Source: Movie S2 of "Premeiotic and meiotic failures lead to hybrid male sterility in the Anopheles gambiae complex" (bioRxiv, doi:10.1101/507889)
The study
The authors cross closely related African malaria mosquitoes, An. merus with An. gambiae or An. coluzzii, in both directions, and examine the testes of the F1 sons to look for possible cellular causes of hybrid male sterility.

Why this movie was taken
It is part of the basic description of the testes and their contents. Testes were dissected from 2-5-day-old adult males and squashed or crushed so that their contents could be seen; in Anopheles, sperm normally mature within two days after adult emergence. This movie is of an F1 hybrid whose mother was An. merus; which species the father was (An. gambiae or An. coluzzii) is not stated for the movie. A companion movie shows a pure species. Single panel, phase contrast microscopy (Olympus BX41, UC90 camera), no fluorescent markers or labels. 118 frames; frame interval, total duration and scale are not given.

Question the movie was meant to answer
What do the cells inside and released from the crushed hybrid testis look like, and what movement, if any, do they show?

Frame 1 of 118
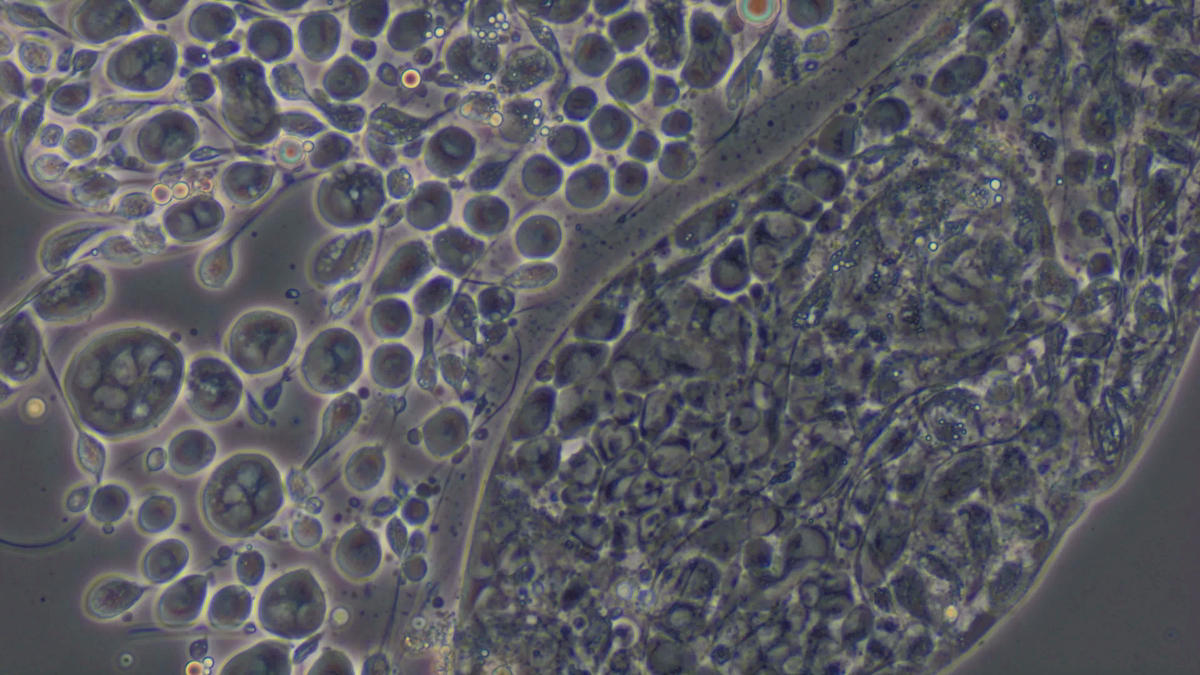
The testis of an adult hybrid mosquito has been crushed, so germ cells now lie outside the sheath beside a part still packed with them. In Anopheles, germ cells develop in synchronous clones inside cysts of somatic cells: spermatogonia divide by mitosis, spermatocytes go through meiosis, and the haploid spermatids compact their nuclei and grow a flagellum. By 2-5 days of adult life, a fertile male should hold many slender mature sperm, and crushing should release sperm with beating tails. The movie asks whether a germline with an An. merus mother and a father of another species reaches that stage.

Here the released population is dominated by round cells of uneven size, probably spermatocytes and early spermatids. Among them, teardrop cells carry a thick body that tapers into a tail, so spermatids have at least begun to elongate. A few cells taper into a tail at both ends, most clearly one beside the largest cell; a normal spermatid grows one flagellum from one pole, so these suggest lost polarity or an extra flagellar base. Several large cells hold two or four pale bodies, and the largest, about three round-cell diameters wide, holds at least six. Even numbers would fit several nuclei left by failed division, but intact cysts or vacuolated, dying cells are possible. A few thin filaments resemble flagella, but I see no dense crowd of slender sperm. That suggests faulty or stalled differentiation, though crushing can also round up and swell cells. Motility cannot be judged from one frame.

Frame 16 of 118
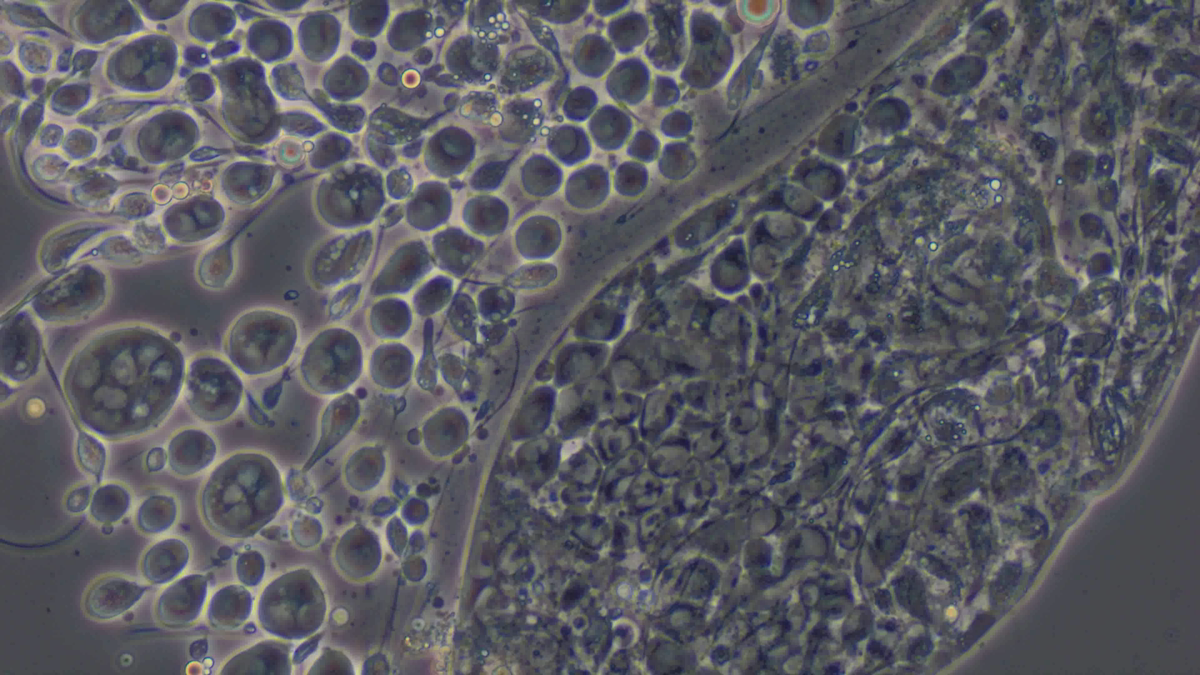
Almost all of the released germ cells are inert over this interval. The round cells, the large compartmented cells and the teardrop spermatids keep their places and outlines, and the spermatid tails show no bending wave. The one clear exception is a thin, flagellum-like filament in the fluid channel between the loose cells and the testis sheath. Its upper half bows outward by about frame 10 and is back by frame 16, a swing of roughly a sixth of a round-cell diameter, while its lower end stays fixed.

If the filament is a sperm tail, its axoneme may be able to bend weakly, which would mean that at least some hybrid germ cells have built a partly working flagellum. However, its moving part shifts together, with no bend travelling along it, and particles in the channel are drifting one way, toward the filament's fixed end. The fluid around it is therefore moving, and passive flexing in that slow flow explains the swing as well. The still spermatids are not evidence of a defect by themselves, because immature tails normally do not beat. More telling is that no swimming sperm have emerged, although the interval is short and its duration unknown.

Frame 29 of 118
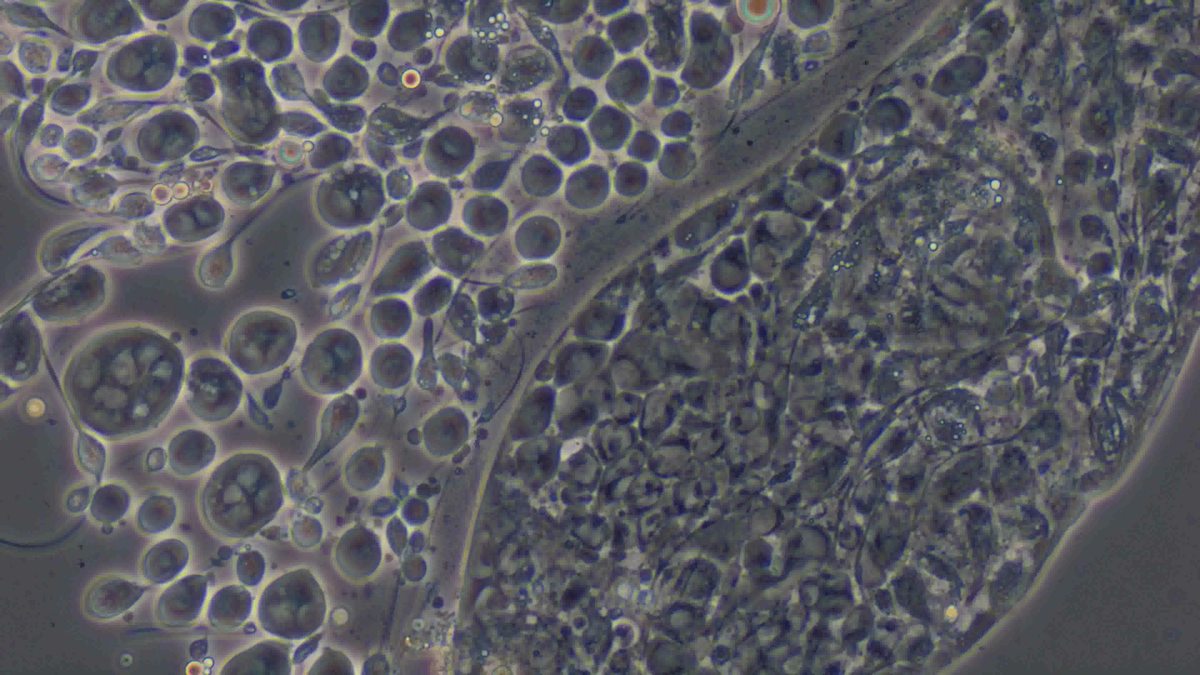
The hybrid germ cells remain almost entirely inert, and the thin filament beside the testis sheath is still the only plausible sign of flagellar activity. After resting for about ten frames, its upper half starts to bow outward again near the end of the interval, as it did before, while its lower end stays fixed and the neighbouring round cells hold still. I cannot follow a bend travelling along it, so this is not a clear flagellar beat. If it is a sperm tail, dynein motors may be sliding its microtubules weakly, without the coordination or freedom needed to swim.

A passive cause remains at least as likely: the particles that move appreciably in the channel still drift along it in one direction, so slow flow could flex a loosely held thread. One tailed spermatid at the edge of the loose cells rolls slightly where its tip meets this channel, which also fits fluid pushing on it. The other teardrop spermatids keep nearly the same tails and the large compartmented cells the same interiors, so no differentiation or breakdown is visible. No free-swimming sperm appear, consistent with few or no functional sperm in this region, although sperm could remain trapped inside the sheath.

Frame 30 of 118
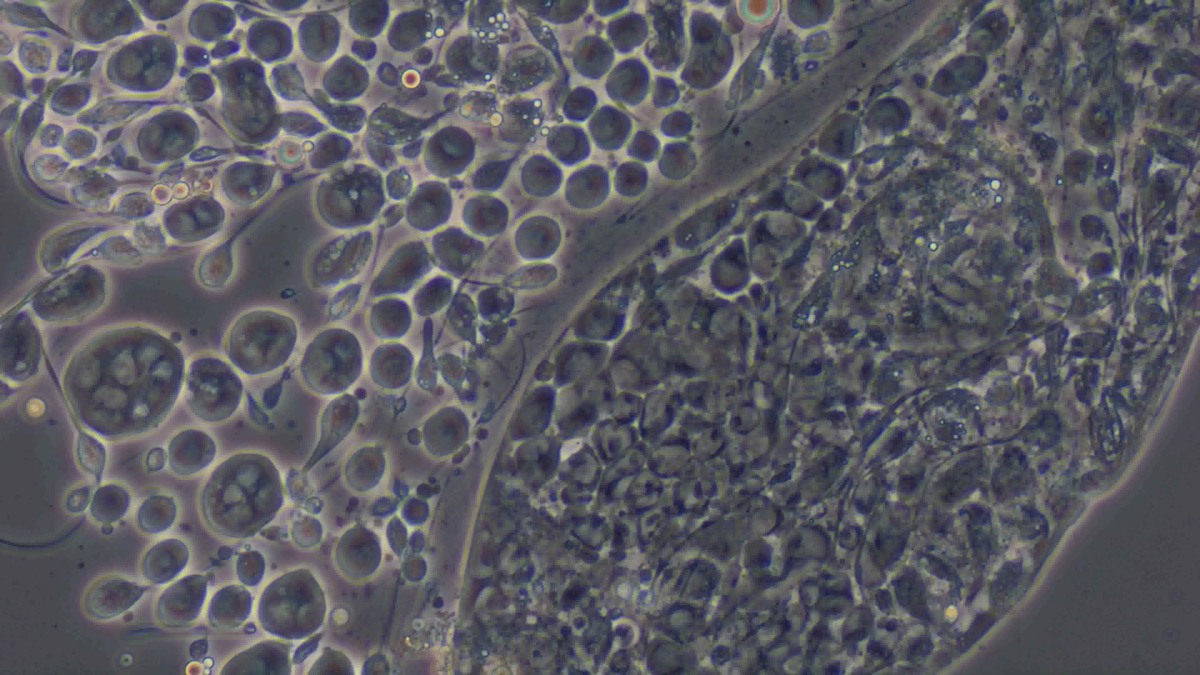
The germ cells still inside the testis sheath stay as inert as the released ones across this single-frame step. Teardrop spermatids lie packed among rounder cells near the outer sheath, and one tail can be followed from its thick cell body between its neighbours. That tail and the nearby bundles of thin, flagellum-like strands keep the same curves, with no bend travelling along them.

Spermatid elongation has therefore begun inside the organ too, so the tailed cells outside are unlikely to be just an effect of crushing. I previously raised the possibility that sperm remained trapped inside; no beating sperm can be seen here, but dense packing could hide or restrain them, and one frame step is too short to rule out slow movement. The filament outside the sheath shows no clear beat either, so its activity remains unproven.

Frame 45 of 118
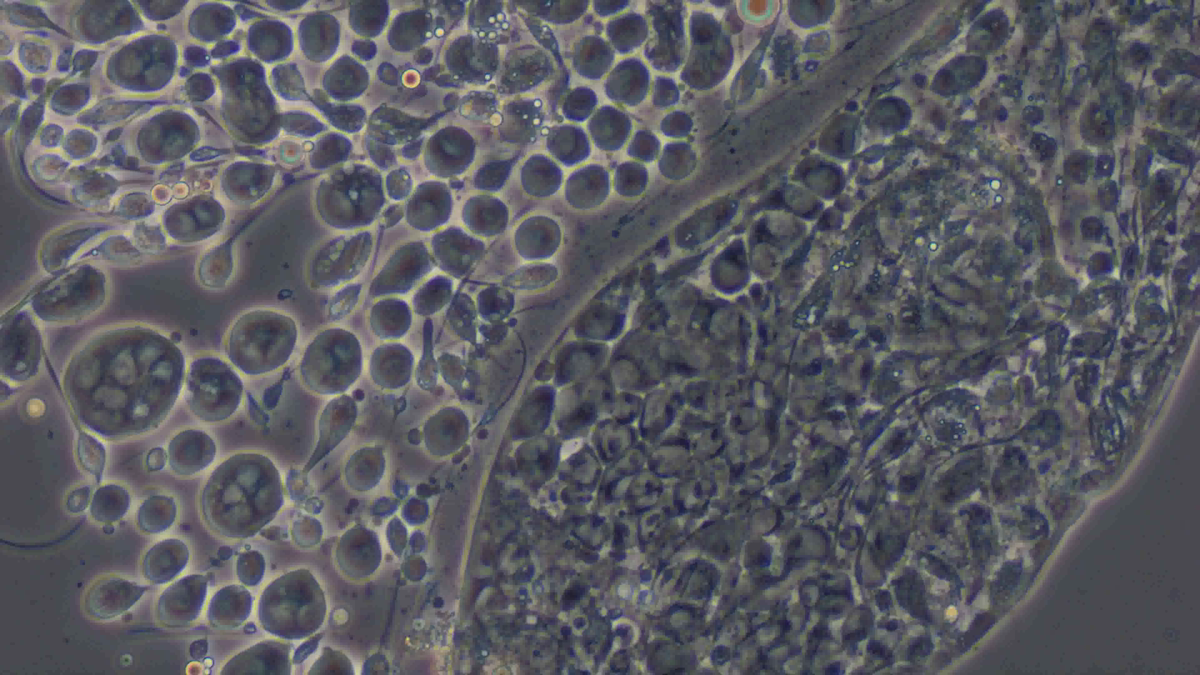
The hybrid germ cells still show no flagellar beating. Round cells, compartmented cells and nearly all tailed spermatids keep their positions and outlines, inside and outside the sheath; one large teardrop spermatid among the loose cells shifts a little while its tail tip stays put. The thin filament beside the sheath remains held at its lower end and stays bowed outward throughout the interval, with no repeated stroke or bend passing along it.

The particles that move in the channel next to the sheath all drift the same way along it, and one in the open fluid at the outer edge of the released cells also moves steadily in one direction. Slow flow, probably fluid still settling or evaporating under the coverslip, carries them, with some jostling on top. A thread held at one end could stay bowed in such a flow without any motor activity. This weakens my earlier suggestion of dynein-driven bending, though a feebly active or tethered flagellum is not excluded.

Still no sperm swims into the open fluid. That fits a germline that begins spermatid elongation but yields few or no motile sperm here, although stillness alone cannot show where development fails.

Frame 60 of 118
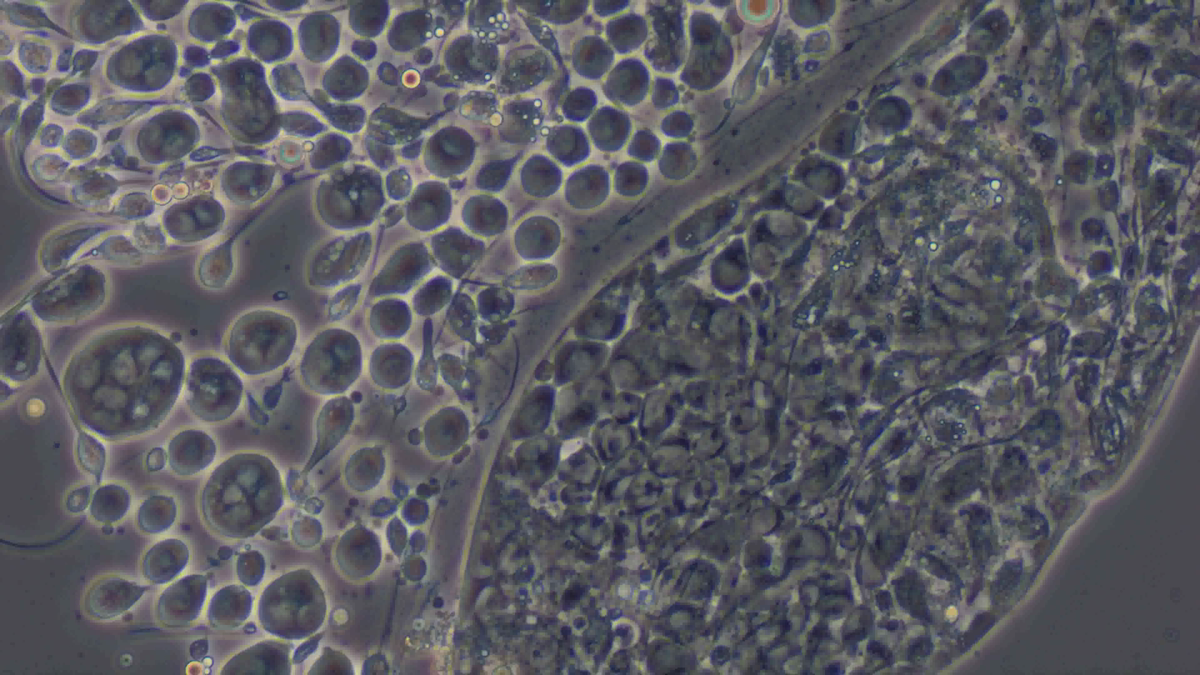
The hybrid germ cells again show no flagellar beating, but several loosely held parts move passively. The thin filament beside the sheath swings back from its outward bow by about frame 51 and then rests, with no repeated stroke or bend passing along it. Two outward swings of such different length, the first lasting about ten frames and the second more than twenty, do not look like the rhythm of a beating flagellum. The particles that move in the same channel continue to drift along it in one direction, so slow flow remains the simplest explanation.

The tailed spermatid at the edge of the loose cells rolls between about frames 47 and 51: its body takes on a broader, smoother outline and the tail reaching into the channel stands out more clearly, then holds still. The large teardrop spermatid among the loose cells slides and tilts about its tail tip. Both move as whole bodies without bending their tails, as expected of cells nudged by fluid or relaxing after the crush. Fluid surrounds the free tail, so crowding alone is unlikely to explain the absence of a beat, but an immature spermatid would not be expected to beat anyway. Still no mature sperm swims free, consistent with few or no functional sperm in this region.

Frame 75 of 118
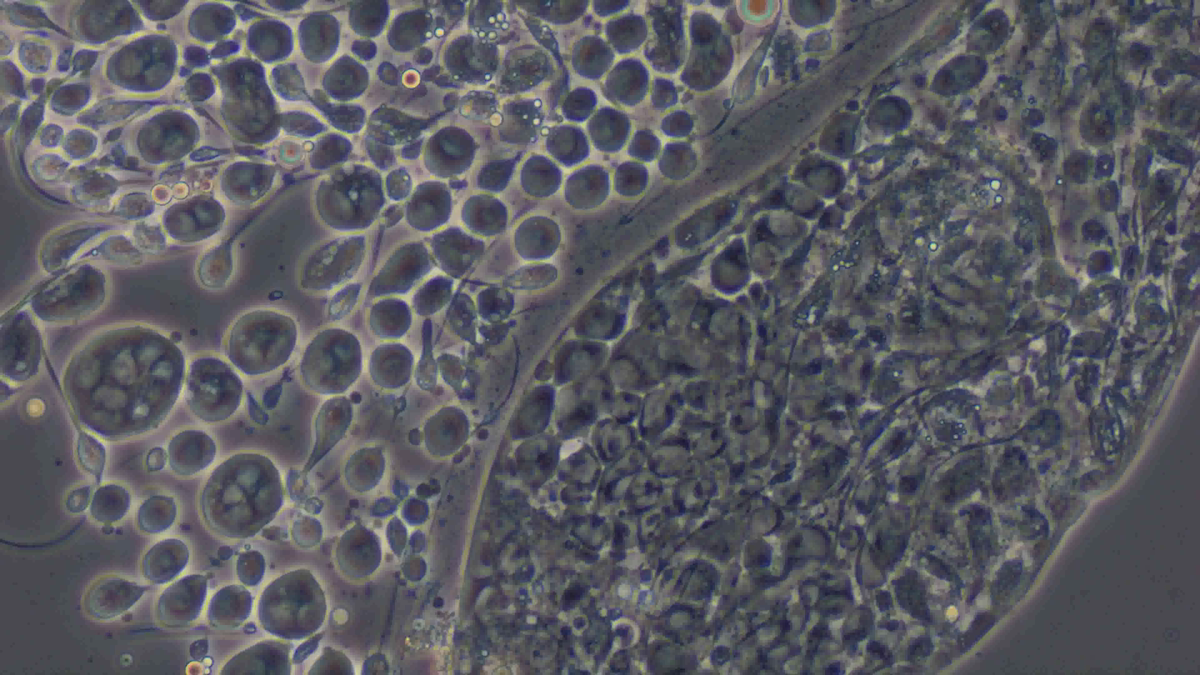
The hybrid germ cells remain without flagellar beating, and nothing suggests that development is progressing on this timescale. The main change is in an oval, granular cell beside the open gap: it slides about a fifth of a round-cell diameter toward the gap, mostly after frame 66, and its pale granules take new places in view. Its length and width hardly change, so it probably rolls or slips as a whole body instead of swelling. The large teardrop spermatid also finishes its small shift. Other cells keep their outlines, and the filament beside the sheath stays still apart from a tremor barely above the limit of detection.

Particles that move in the fluid channel keep drifting along it in the same direction. Slow flow and the settling of a crushed preparation explain all of these movements without cell motility.

The released cells show no progressive swelling or bursting, so gross lysis during recording probably does not explain the stillness. Intact outlines do not prove that the cells are metabolically active, however, and dissection could have harmed them earlier. The continued absence of swimming sperm still fits a shortage of functional sperm here; a pure-species testis prepared the same way is the key control.

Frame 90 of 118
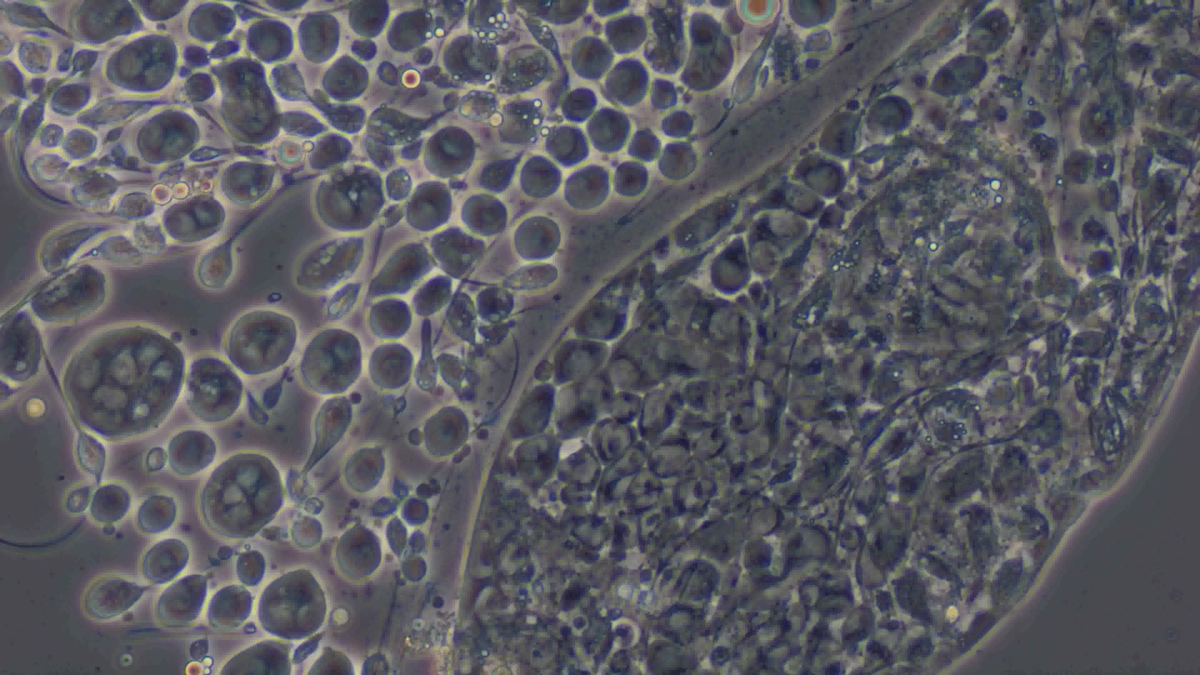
The hybrid germ cells remain inert, with no flagellar beating and no visible step in differentiation or breakdown. Round cells, tailed spermatids and large compartmented cells keep their shapes and neighbours, and the tissue inside the sheath holds its arrangement too. The oval, granular cell beside the open gap only creeps on slightly from its earlier slide. The thin filament in the fluid channel stays in place with nearly the same curve and makes no stroke.

The particles that move in that channel all drift along it in the same direction, the larger ones by about half a round-cell diameter over this interval. Slow flow therefore continues while the filament stays still, so steady flow by itself does not keep it moving; its earlier swings probably needed a local disturbance or a change in what held it. If the filament is a sperm tail, its axoneme is producing no detectable beat here, which further weakens my early suggestion of feeble dynein-driven bending; tethering or damage during dissection could also silence it. Still no sperm swims free, so the evidence continues to favour few or no motile sperm in this region.

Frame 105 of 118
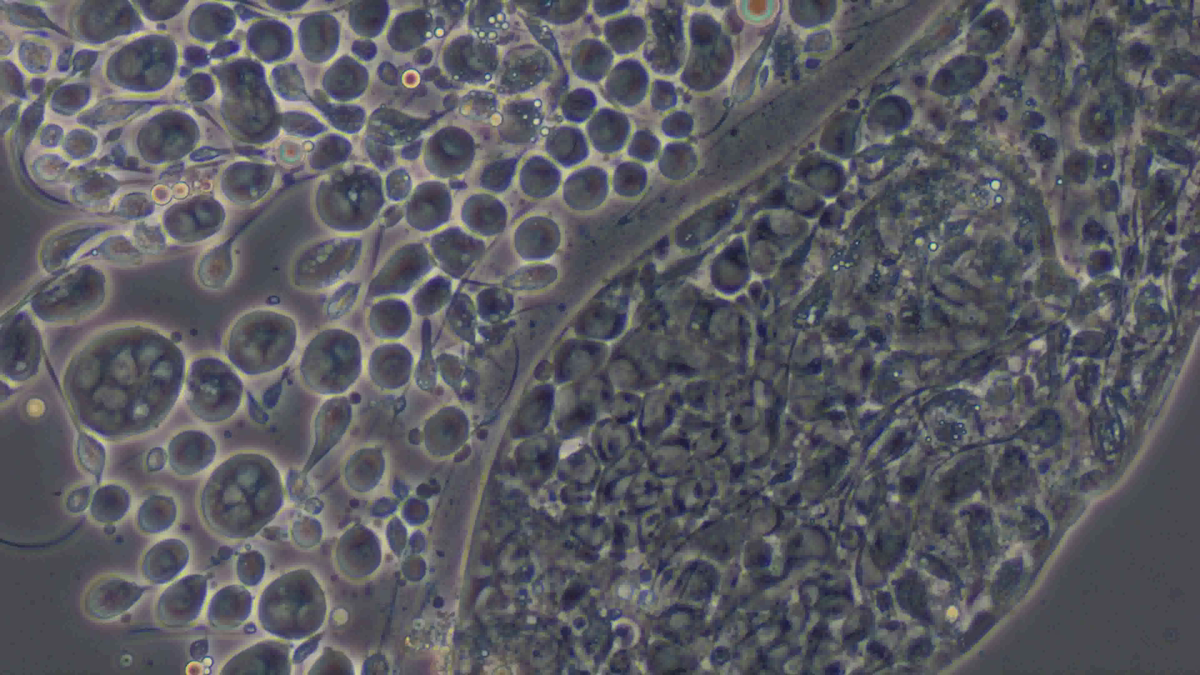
The hybrid germ cells remain immotile, and no further differentiation or breakdown is visible. Round cells, tailed spermatids and compartmented cells keep their shapes and neighbours on both sides of the sheath, apart from a slow creep of the oval, granular cell and some of the loose round cells. The filament in the fluid channel holds almost the same curve and makes no stroke, while particles that move around it drift one way along the channel in the continuing slow flow.

What this nearly static population does show is uneven cell size: single round cells range from about 0.7 to 1.2 times the typical diameter, and the bodies of the tailed spermatids differ widely too. Spermatids from normal meiosis should be fairly uniform within a cyst, so some of these may come from failed or unequal divisions that did not stop tail growth. That is a guess, because mixed stages, swelling and fusion during crushing could also produce the spread, and DNA content cannot be read in phase contrast. Still no sperm swims free.

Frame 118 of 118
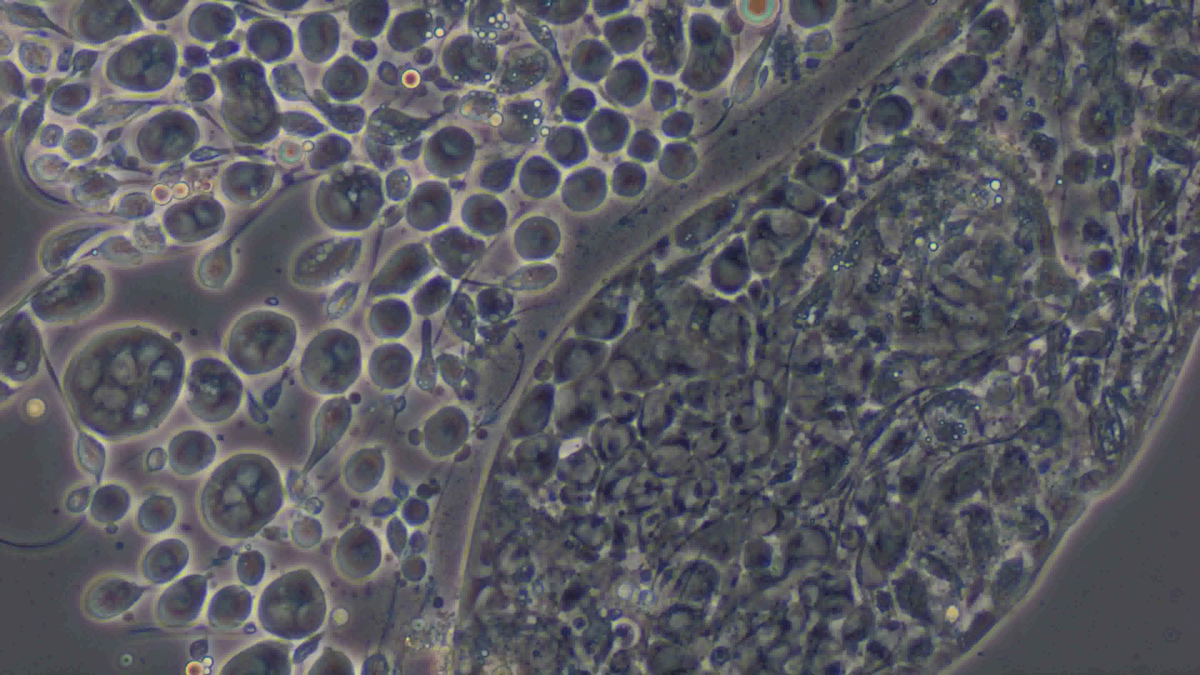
The hybrid germ cells end the recording much as they began, without swimming sperm or any visible step in differentiation. Round cells, tailed spermatids and compartmented cells stay beside the same neighbours on both sides of the sheath, and the spermatid tails stay still. Only the thin filament in the fluid channel clearly changes: after its long rest, its upper half bows outward again from about frame 112, just as a particle carried down the channel reaches it. The particle lies over the filament at the end and adds to its kinked look. That timing fits a thread pushed or dragged by something drifting past. There is no repeated stroke or travelling bend, so passive flexing is the simpler reading, though a weakly active flagellum cannot be excluded.

Overall, this germline makes cells that begin to grow tails, some of them at both ends, but yields no visible motile sperm here, at an age when sperm should normally be mature. Failure around meiosis or during spermatid elongation is a reasonable guess: the uneven cell sizes and the large cells with two or four pale bodies hint at faulty divisions, and the two-tailed cells at disturbed polarity. Locating the defect would need chromosome or DNA-content data from staged cells.

